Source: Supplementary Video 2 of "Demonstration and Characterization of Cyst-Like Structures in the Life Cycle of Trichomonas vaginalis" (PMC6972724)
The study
The authors grow this human urogenital parasite in axenic culture and ask whether, besides the flagellated trophozoite, it has a cyst-like form ("cyst-like structures", CLS), and whether cells can change from one form to the other.

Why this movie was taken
It belongs to the excystation assay. CLS were enriched from 48 h cultures by incubation in distilled water (12 h, 4°C), washed, and put in fresh TYI-S-33 medium at 37°C, renewed every 24 h. The movie shows live cells at the 86 h time point. It is a single panel: a bright-field-type grey image overlaid with calcofluor white (blue), a dye that binds chitin and cellulose. The authors score blue-stained cells as CLS and unstained viable cells as trophozoites. Confocal microscope; scale bar 10 µm. There are 50 frames; the frame interval is not stated, and no clock is printed. Which of the two isolates was filmed is not stated.

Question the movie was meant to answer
At this time point, what do calcofluor-stained and unstained cells look like, and how does each behave?

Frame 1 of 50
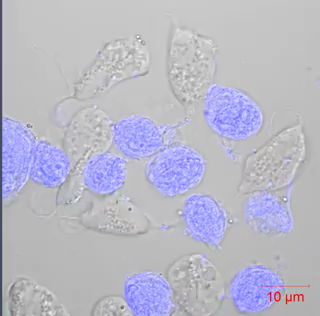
*Trichomonas vaginalis* normally lives as a trophozoite, a wall-less, flexible cell. Four anterior flagella and a recurrent fifth, which drives an undulating membrane, propel it, and a microtubular axostyle runs through the body to a posterior tip. The experiment asks whether cyst-like cells returned to warm, rich medium can resume this form. Calcofluor should report chitin- or cellulose-like surface polysaccharide, while motility tests whether the unstained cells are working trophozoites.

At 86 h both kinds of cell are present, roughly ten stained and eight unstained, some cut off by the field edge. The unstained cells are mostly elongated or spindle-shaped. Several extend fine flagella from one end, and some taper at the other, probably over the axostyle. Their granules probably include hydrogenosomes. Calcofluor marks them only as scattered surface specks. The stained cells are mostly rounded or oval, about 9–12 µm across, without obvious free flagella, though a few keep a pointed end or stained strands, and one stains more weakly.

The dye covers the whole cell profile as a mottled texture, not just a rim. That could be wall material seen across the surface, but dye entering damaged cells could look similar. Coexistence alone does not show that one form became the other, and one frame cannot show movement.

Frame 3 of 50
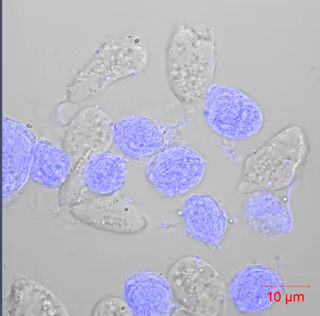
The unstained cells now behave as working trophozoites: their flagella change position from frame to frame and their flexible bodies deform. The spindle cell beside the weakly stained one sweeps the flagella that arched ahead of it back along its flank, and the uppermost cell's forward flagellum shrinks to a faint stub, probably beaten out of focus. Below the central cluster, one trophozoite fills in its notched flank, becomes a smooth spindle and advances about 2 µm at its flagellated end, while its rear pulls slightly away from the strand near a stained cell. Dynein-driven flagella probably supply the pull, with cortical actin reshaping the wall-less body. Inside the rounded unstained cell, granules and vacuoles shift as much as in the moving trophozoites, so its cytoplasm is active although no flagella show.

The stained cells keep their outline, position and texture. Stained specks travel with the moving trophozoites, so this stillness is not a frozen dye image. It fits a walled, quiescent form, but dead or firmly attached cells would look the same. No cell converts.

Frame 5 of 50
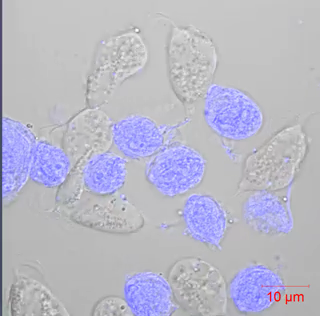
The trophozoites stay flexible and motile, and the upper elongated one swings its flagellated end onto a neighbour. Through frame 4 fine filaments leave its narrow end, one arching over a faintly stained, rounded blob. By frame 5 that end lies about 5 µm away against the clustered unstained cell, and a dark bundle runs from it along the neighbour's edge and splits into at least two free filaments. These are most likely its anterior flagella, which makes the narrow end the front. The granule-poor zone just behind probably contains the nucleus, which is anterior in *T. vaginalis* (PMC9698047). Flagellar beating probably swings the front, and the body shortens and bends because no wall resists it. The blob stays behind and loses its sharp rim but not its weak stain, perhaps because the flagella draped over it have left.

The uppermost cell fills in its notched anterior edge, and flagella extend again ahead of it and of the spindle cell, as expected for a repeating beat. Flagella also arch from the cell at the lower left edge.

The stained cells again keep their shape and position beside these moving neighbours, so dormancy and death remain unresolved.

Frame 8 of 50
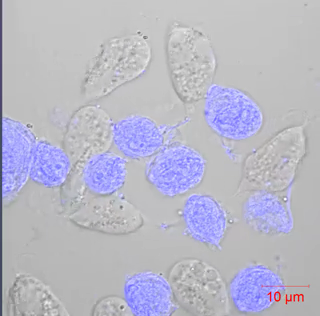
The upper trophozoite swings its flagellated front back and then clear of the clustered trophozoite, so their contact is brief and reversible. In frames 6 and 7 flagella still bridge from this end to the neighbour's edge, while the front moves about 3 µm back toward the faint blob and the body stretches. By frame 8 it has separated, leaving a narrow gap, and the body is smoother and broader. This to-and-fro swing fits active bending driven by the flagella and undulating membrane, with a compliant cortex, at least as well as passive release of an adhesive contact. Flagella can make such links: cultured trichomonads have been seen joined through them (PMC8630684).

The uppermost trophozoite reshapes only its anterior end, which becomes notched in frame 7 and rounded in frame 8, while its clear tail tip stays in place. That tip probably helps to hold it, leaving flagellar beating to deform the front. In the clustered trophozoite, a row of granules runs into the narrow end, beside which fine flagella loop in frame 7. The row is probably hydrogenosomes aligned along the costa or axostyle.

The stained cells show no comparable bending or displacement, and none visibly excysts.

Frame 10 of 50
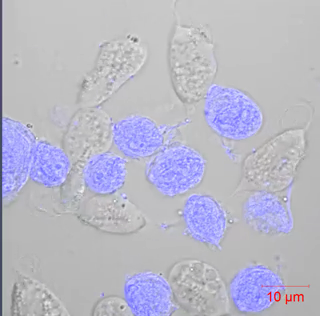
The trophozoites keep beating and reshaping without travelling far, so they look motile but held in place. The upper one lengthens and narrows again, and by frame 10 its flagellated front has closed the gap and lies against the clustered trophozoite. Its release in frame 8 was therefore one phase of a repeated swing, not a departure. One flank becomes scalloped close to this front, with a dark ruffle and a hollow behind it. The position fits the undulating membrane, which starts near the flagellar base, but cortical bending could look similar.

The uppermost trophozoite squares off its anterior end and extends a flagellum straight forward while its tail stays put, which supports posterior attachment. The spindle cell's flagella open into a wider loop. Below the cluster, a trophozoite draws back the tip that faces its neighbour by about 2 µm, and its granules fall more nearly into a row, perhaps along the axostyle or costa.

The stained cells again hold their shape and position, and none visibly opens.

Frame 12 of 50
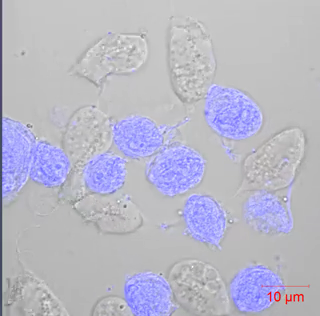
The upper trophozoite pulls its flagellated front free of the clustered trophozoite, still joined to it by a fine thread. In frame 11 the front narrows against the neighbour. By frame 12 the body is shorter, from about 18 to 15 µm, the front has squared into two corners more than 4 µm from the contact site, and the thread runs from one corner back to that site while finer filaments fringe the other. Because this is the flagellated end, the thread is probably one or more flagella still touching the neighbour, and their pull could square off the soft cortex. A strand of drawn-out membrane could look similar.

The uppermost trophozoite's flagellum sweeps from forward to sideways, then its front rounds out and advances about 2 µm while its tail stays put, again consistent with posterior attachment. The trophozoite below the cluster hollows one flank.

The stained cells neither bend nor open, even those touching moving trophozoites.

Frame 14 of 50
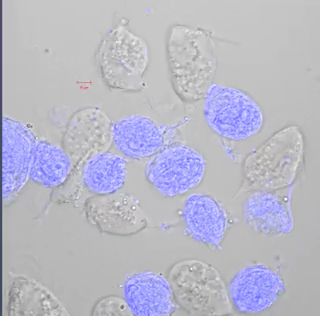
The upper trophozoite comes fully free of its clustered neighbour and pivots: its long axis turns by about 55° between frames 12 and 14, so the body stands upright with the flagellated front downward. Fine filaments move with that front: curved threads lie beside it in frame 13, and one trails from a corner in frame 14. They are probably anterior flagella, since the recurrent flagellum of *T. vaginalis* has no free end (PMC8630684), and their dynein-driven beat probably turns the cell. The clustered trophozoite's narrow end is probably anterior too, since its nearby flagella change from a loop to a backswept tuft.

The uppermost trophozoite squares off its front and holds a flagellum sideways, with its tail in place. Below the cluster, a trophozoite shortens by about 2 µm at the end facing its neighbour, while a thin line now joins its other end to the stained strand, perhaps an axostyle tip.

The stained cells stay still; the small nick in one is residue from the moved scale bar, not excystation.

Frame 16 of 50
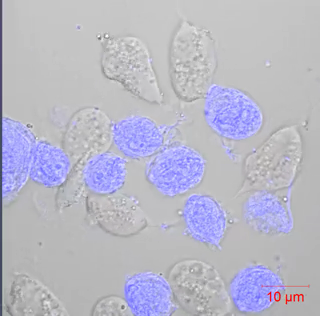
The upper trophozoite keeps pivoting and also stretches, showing how little its wall-less body resists deformation. Its axis turns by about another 40°, with front and rear moving opposite ways between frames 14 and 15, while the body lengthens from about 14 to 19 µm. A corner of the broad front draws out into a point directed toward the uppermost cell's rear, and the opposite flank hollows. Faint filaments at the tip suggest flagella pulling on a soft cortex; actin-driven extension could add to the taper.

The uppermost trophozoite turns its squared front into a peak with flagella reaching forward, while a clear lobe bulges from its flank in frame 15 and subsides. Its clear tail is no longer visible by frame 16 and the rear is blunt, yet the cell stays put, so that tail is not its only hold. The spindle cell also peaks at frame 15 as its flagella swing forward, then rounds again, while its opposite tip holds still. The clustered trophozoite's narrow end sharpens and shifts beside its looped flagella.

The stained cells keep their outlines. Only the free end of a stained strand shifts as the upper cell's filaments come near, so it was probably pushed and is not evidence that its cell is active.

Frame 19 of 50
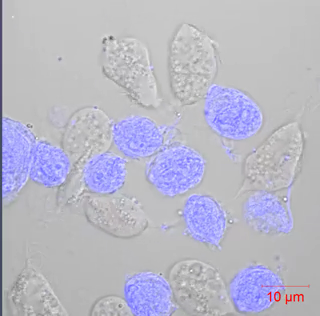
The upper trophozoite pauses its turn and blunts its front. The drawn-out point moves about 1 µm further by frame 17, then broadens and frays, and its hollow flank straightens by frame 18. The granule-free zone behind the tip was present from the first frame, so it is not newly formed cytoplasm pushed out by actin; it probably contains the anterior nucleus and travels with the front. Fine projections fringe the nearby flank; they could be filopodia-like, or flagella and undulating membrane.

In the uppermost trophozoite, the flagella sweep back along one flank, the front rounds and then narrows, and a line appears across the rear third. Without constriction it is probably a surface fold or an overlying flagellum, not a division furrow. Its rear stays blunt, without the earlier clear tail. At the lower left edge, another trophozoite's front rises into a peak about 2–3 µm further forward as flagella unfold ahead of it, consistent with flagellar pull on a soft anterior.

The stained cells keep their shape and position, without visible opening.

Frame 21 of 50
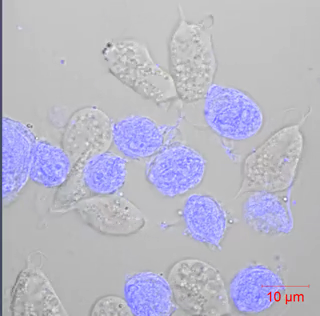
The upper trophozoite resumes its turn, swinging its clear front about 3–4 µm sideways until, by frame 21, it touches the uppermost trophozoite's rear. Its length hardly changes and its opposite end moves only about 1 µm, so the body pivots by about 15° rather than stretching. Granules line both sides of the clear zone, as expected if it holds the nucleus. Fine filaments still fringe the squared tip, consistent with flagella turning the front.

In the uppermost trophozoite, the flagella swing off the flank in frame 20. By frame 21 one reaches forward from a sharp peak and another loops at the opposite corner. The line across its rear fades without any constriction, so it was not a division furrow.

The clustered trophozoite extends its narrow end by about 2 µm. The trophozoite below sharpens its facing end, from which a fine bundle runs beneath the neighbour's tip, probably its own flagella, and its thin link to the stained strand is lost.

The stained cells keep their shape and position, and none opens.

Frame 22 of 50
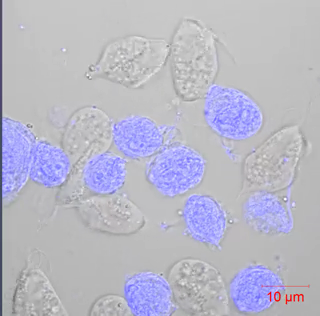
The upper trophozoite turns as a whole: its clear front swings about 11 µm up the flank of the uppermost trophozoite, while its opposite end moves about 7 µm the other way. With both ends moving, this is rotation of a free body by roughly 55°, probably driven by flagellar torque, so no firm anchor holds this cell. The particles on the rear travel with it, and that end now narrows to a tail, perhaps over the axostyle. The front leads the turn, although its flagella are not resolved in this frame. The body also broadens as it turns, so its cortex remains compliant.

The uppermost trophozoite rounds its peaked front as its flagella sweep back along one side. The clustered trophozoite retracts its narrow end by about 2 µm with its flagella trailing. The front of the trophozoite below also blunts, leaving a straight filament bundle that runs past the neighbour's tip and bends beyond it, probably its anterior flagella.

The stained cells neither move nor open.

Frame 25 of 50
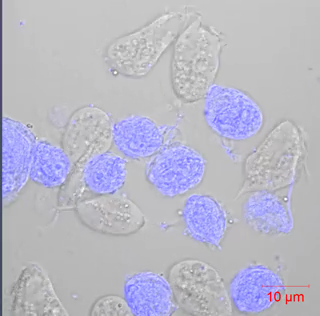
The upper trophozoite keeps turning and narrows at the front: its clear end climbs about 7 µm to lie beside the uppermost cell's flagellated front by frame 25. Its particle-bearing end shifts about 5 µm by frame 23, moves less by frame 24, then nearly stops. The body hardly changes length, but its front slims to a neck with the clear zone inside and the granules lie behind. Flagellar pull probably draws it out. Fine filaments run from this tip, though some may belong to the neighbour. The far end rounds off, so its narrowing at frame 22 was transient and not good evidence for the axostyle tip. Since frame 12 the cell has turned through roughly 180°.

The uppermost trophozoite's front peaks as its flagella sweep forward in frame 23. The spindle cell's flagella swing backward and its front rounds while its tail stays put, again fitting posterior attachment. At lower left, the looped flagella leave view and the front blunts by frame 25. Below the cluster, the trophozoite keeps a smoothly rounded front from which a straight bundle passes its neighbour's tip and splays, probably into its beating flagella.

The stained cells remain still and closed.

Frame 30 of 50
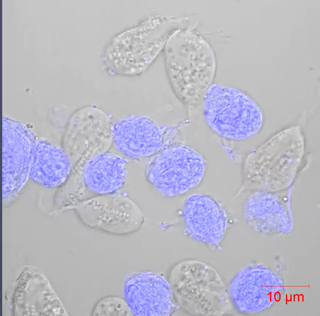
The uppermost trophozoite re-forms the clear tail that it lost at frame 16: its blunt rear narrows into a process about 3–4 µm long, appearing by frame 28 and sharper by frame 30. The axostyle probably supports this tail, while traction thins the soft cortex around it. The tail meets a stained strand, whose end returns by about 2 µm to its earlier position, so the two are probably joined by an adhesive but yielding link. The cell's front peaks through frame 28, then rounds and draws back as its flagella swing sideways, and the shift of the whole body could help to bring the tail back.

The upper trophozoite stops turning. Granules line one flank beside the clear zone, much as in the first frames, perhaps hydrogenosomes along the costa.

The spindle cell's front sharpens when its flagella swing forward at frame 27, its tail still in place. At lower left, the front peaks in frames 26–29 with flagella extended, then blunts, again linking anterior shape to flagellar pull. Below the cluster, a trophozoite keeps a flagellum-like bundle bent around its neighbour's tip.

The stained cells stay still and closed.

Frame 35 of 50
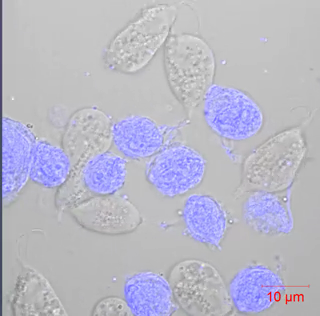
The upper trophozoite swings its front without turning again. By frame 35 the tip has moved about 4 µm while the particle-bearing rear barely moves, and the narrow neck has shortened and broadened. The clear zone is still there, so granules have not flowed into it; this fits a nucleus inside a front that relaxes as flagellar pull changes. A long flagellum now arches near this tip, probably its own.

At lower left, flagella unfold about 7 µm ahead and the front re-peaks. The trophozoite below the cluster has a blunt front at frame 33, then sharpens it and advances about 2 µm against its neighbour's tip by frame 35, as its straight bundle leaves view. The spindle cell's sharp tail blunts at frame 35, so the end at its presumed anchor is deformable too. The uppermost trophozoite's tail stays on the stained strand.

Stained particles now drift freely between frames, so specks on trophozoites may be picked-up debris rather than their own polysaccharide. The stained cells stay put amid this drift, so they are probably attached; they remain closed.

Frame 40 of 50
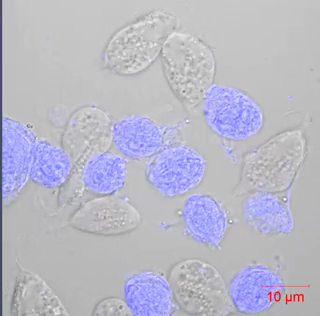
The uppermost trophozoite loses its tail contact again yet stays in place. Its clear tail shortens by about 2–3 µm and blunts, while the stained strand it touched keeps its position. As at frame 16, the cell does not drift off, so the strand is not its only anchor; its flank still rests against a stained cell, and it may also adhere to the glass.

Below the cluster, the trophozoite's point separates from its neighbour by frame 39, and by frame 40 fine filaments fan out from it. These are probably its own flagella, again making this end anterior. The clustered trophozoite's flagella trail out to about 6 µm, then loop.

At lower left, the front is peaked with flagella forward, rounds as they fold back in frames 37–38, then peaks again when they re-extend, repeating the coupling of flagellar beat to anterior shape. The spindle cell's tail re-sharpens, so its blunting was reversible.

The stained cells remain still and closed.

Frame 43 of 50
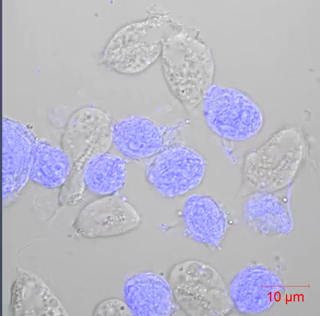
The trophozoite below the cluster shows flagella clearly at its pointed front: one curls from that end in frame 41, and fine filaments converge there in frame 42. By frame 43 they are bunched against the tip or out of focus, the front is blunter and has shifted about 2–3 µm away from the clustered cell's tip, and the granules gather into a tighter group. Flagellar torque on the soft cortex probably moves the front, and internal flow or a slight roll of the cell could both regroup the granules.

The upper trophozoite roughens the flank beside its clear front, and flagella bunch just ahead of it; the ruffled edge could be the undulating membrane. The spindle cell peaks as its flagella reach forward in frame 41, then rounds as they sweep back along its flank by frame 43. At lower left, the front rounds when its flagella leave view, then peaks again as one extends about 7 µm.

The stained cells remain still and closed.

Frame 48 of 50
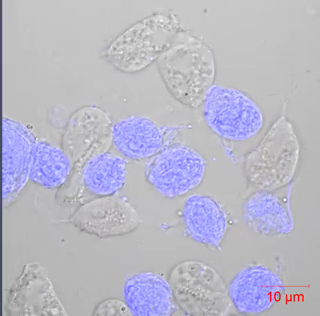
The trophozoites keep turning flagellar beat into shape change at the front. The spindle cell squares off in frame 45 with flagella at one corner, rounds, then peaks by frame 48 as flagella reach about 7 µm ahead, bundled at the base and splayed at the tips. At lower left the flagella arch forward in frame 45 and leave view by frame 48, when the front is blunt and about 3 µm to one side. Below the cluster, a straight filament bundle extends from the flagellated end, while a fine point marks the opposite end, probably the axostyle tip.

The uppermost trophozoite's clear tail, present again by frame 43, lasts through frame 46, then blunts and rounds off by frame 48. Either soft cytoplasm around the axostyle retracts or the tip tilts out of focus. The upper trophozoite keeps its clear zone beside the contact with its neighbour, with granules packed along the outer flank. The uppermost cell shows a similar clear area near its front, and both probably mark the nucleus.

The stained cells remain still and closed.

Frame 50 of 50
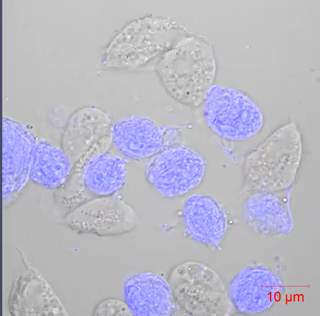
The trophozoites are still beating and deforming as the movie ends. The upper trophozoite abruptly redraws its rear: rounded through frame 49, it is a sharp corner by frame 50, while the facing flank hollows. A fine straight line now runs from that corner toward its neighbour, perhaps the edge of a thin cytoplasmic fold or a flagellum.

The spindle cell's flagella reach forward through frame 49, then largely disappear as its front leans about 2 µm sideways. At lower left, flagella arch overhead in frame 49, then extend from a re-peaked front. Below the cluster, the trophozoite loses its visible filament bundle, shifts about 1 µm forward and spreads its granules lengthwise. Its fine rear point rounds away, weakening my axostyle reading.

The stained cells never visibly beat, bend or open. Unstained cells with flagella are thus active trophozoites, while the stained cells' stillness fits a cyst-like state without proving viability; no conversion was seen.

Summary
*Trichomonas vaginalis* trophozoites are wall-less, so beating flagella can bend and stretch the whole body over its axostyle, probably with actin reshaping the cortex. Motile unstained cells and still, calcofluor-stained cells lie side by side at 86 h. The interval is unstated, so times are frame numbers. The upper trophozoite rests its flagellated front on its clustered neighbour and leaves it (frames 5–12), then turns through roughly 180° (12–25): about 95° by frame 16 with stretching from about 14 to 19 µm, then a pause, then about 55° in one step at frame 22. It keeps a granule-free zone near its front throughout, probably the nucleus, and redraws its rear at frame 50. The uppermost cell loses its clear tail at frame 16, re-forms it by 28–30 and loses it again, yet stays in place. The spindle and lower-left cells also stay in place while their fronts repeatedly peak as flagella reach forward and blunt as these sweep away (for example 13–16, 26–30, 41–48). The trophozoite below the cluster repeatedly sharpens and blunts its flagellated front against its neighbour. The stained cells keep their shape and place throughout, apart from a whole-field shift of about 0.1 µm, and none opens.

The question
The movie clearly answers how the two kinds look and behave. Stained cells are mostly rounded or oval, mottled across the whole profile, without obvious beating flagella, and still from frame 1 to 50, although movie compression could hide very faint internal motion. Most unstained cells are elongated, granular and flexible. Flagellar motion is plain in frames 1, 5, 21 and 35, and whole-body turning in 12–25. A few unstained cells are rounder and show no clear flagella. In the authors' 30 h encystation movie, stained cells are just as still beside moving unstained ones. What the stained cells are is only partly answered: stillness fits a cyst-like form, but attached or dead, dye-permeable cells could look the same. Conversion is not shown. The trophozoites could have come from excystation or from carried-over trophozoites that multiplied. In iron-depletion pseudocyst cultures, residual trophozoites do multiply on return to rich medium (PMC13750659). Reports on reversal of such pseudocysts disagree: one study found it (PMC5607515), another did not (PMC13750659).

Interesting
The rounded, vacuolated unstained cell beside two stained cells shows no external flagella, yet its contents move as much as those of the swimming cells, so it is not inert. It could be a wall-less pseudocyst, in which internalised flagella are reported to keep beating inside vacuoles (PMC9698047), or a stressed trophozoite. Confidence is high that its interior is moving, low for the pseudocyst. Tubulin labelling with a viability dye, then tracking that cell, would help decide.

Calcofluor staining is uneven: one cell is weak, a nearby blob is faint, and stained strands project from some cells. A later paper says that most cyst-like cells in this type of assay put out flagella by 72 h but only about 9% fully reverted by 3.5 days (PMC13750659), so the still strands could be coated flagella or shed wall. The weak cell could be building or losing a wall, or be dying. Confidence is low. Long time-lapse with a membrane-impermeant death dye, tubulin labelling, chitinase or cellulase treatment, and electron microscopy could test this.

Front shape follows flagellar position in several trophozoites that barely travel. This suggests flagellar pull on a soft, attached body; confidence is moderate for the association and low for the cause. Fast imaging with actin inhibitors, and adhesion-blocking surfaces, would separate flagellar force, actin and attachment.

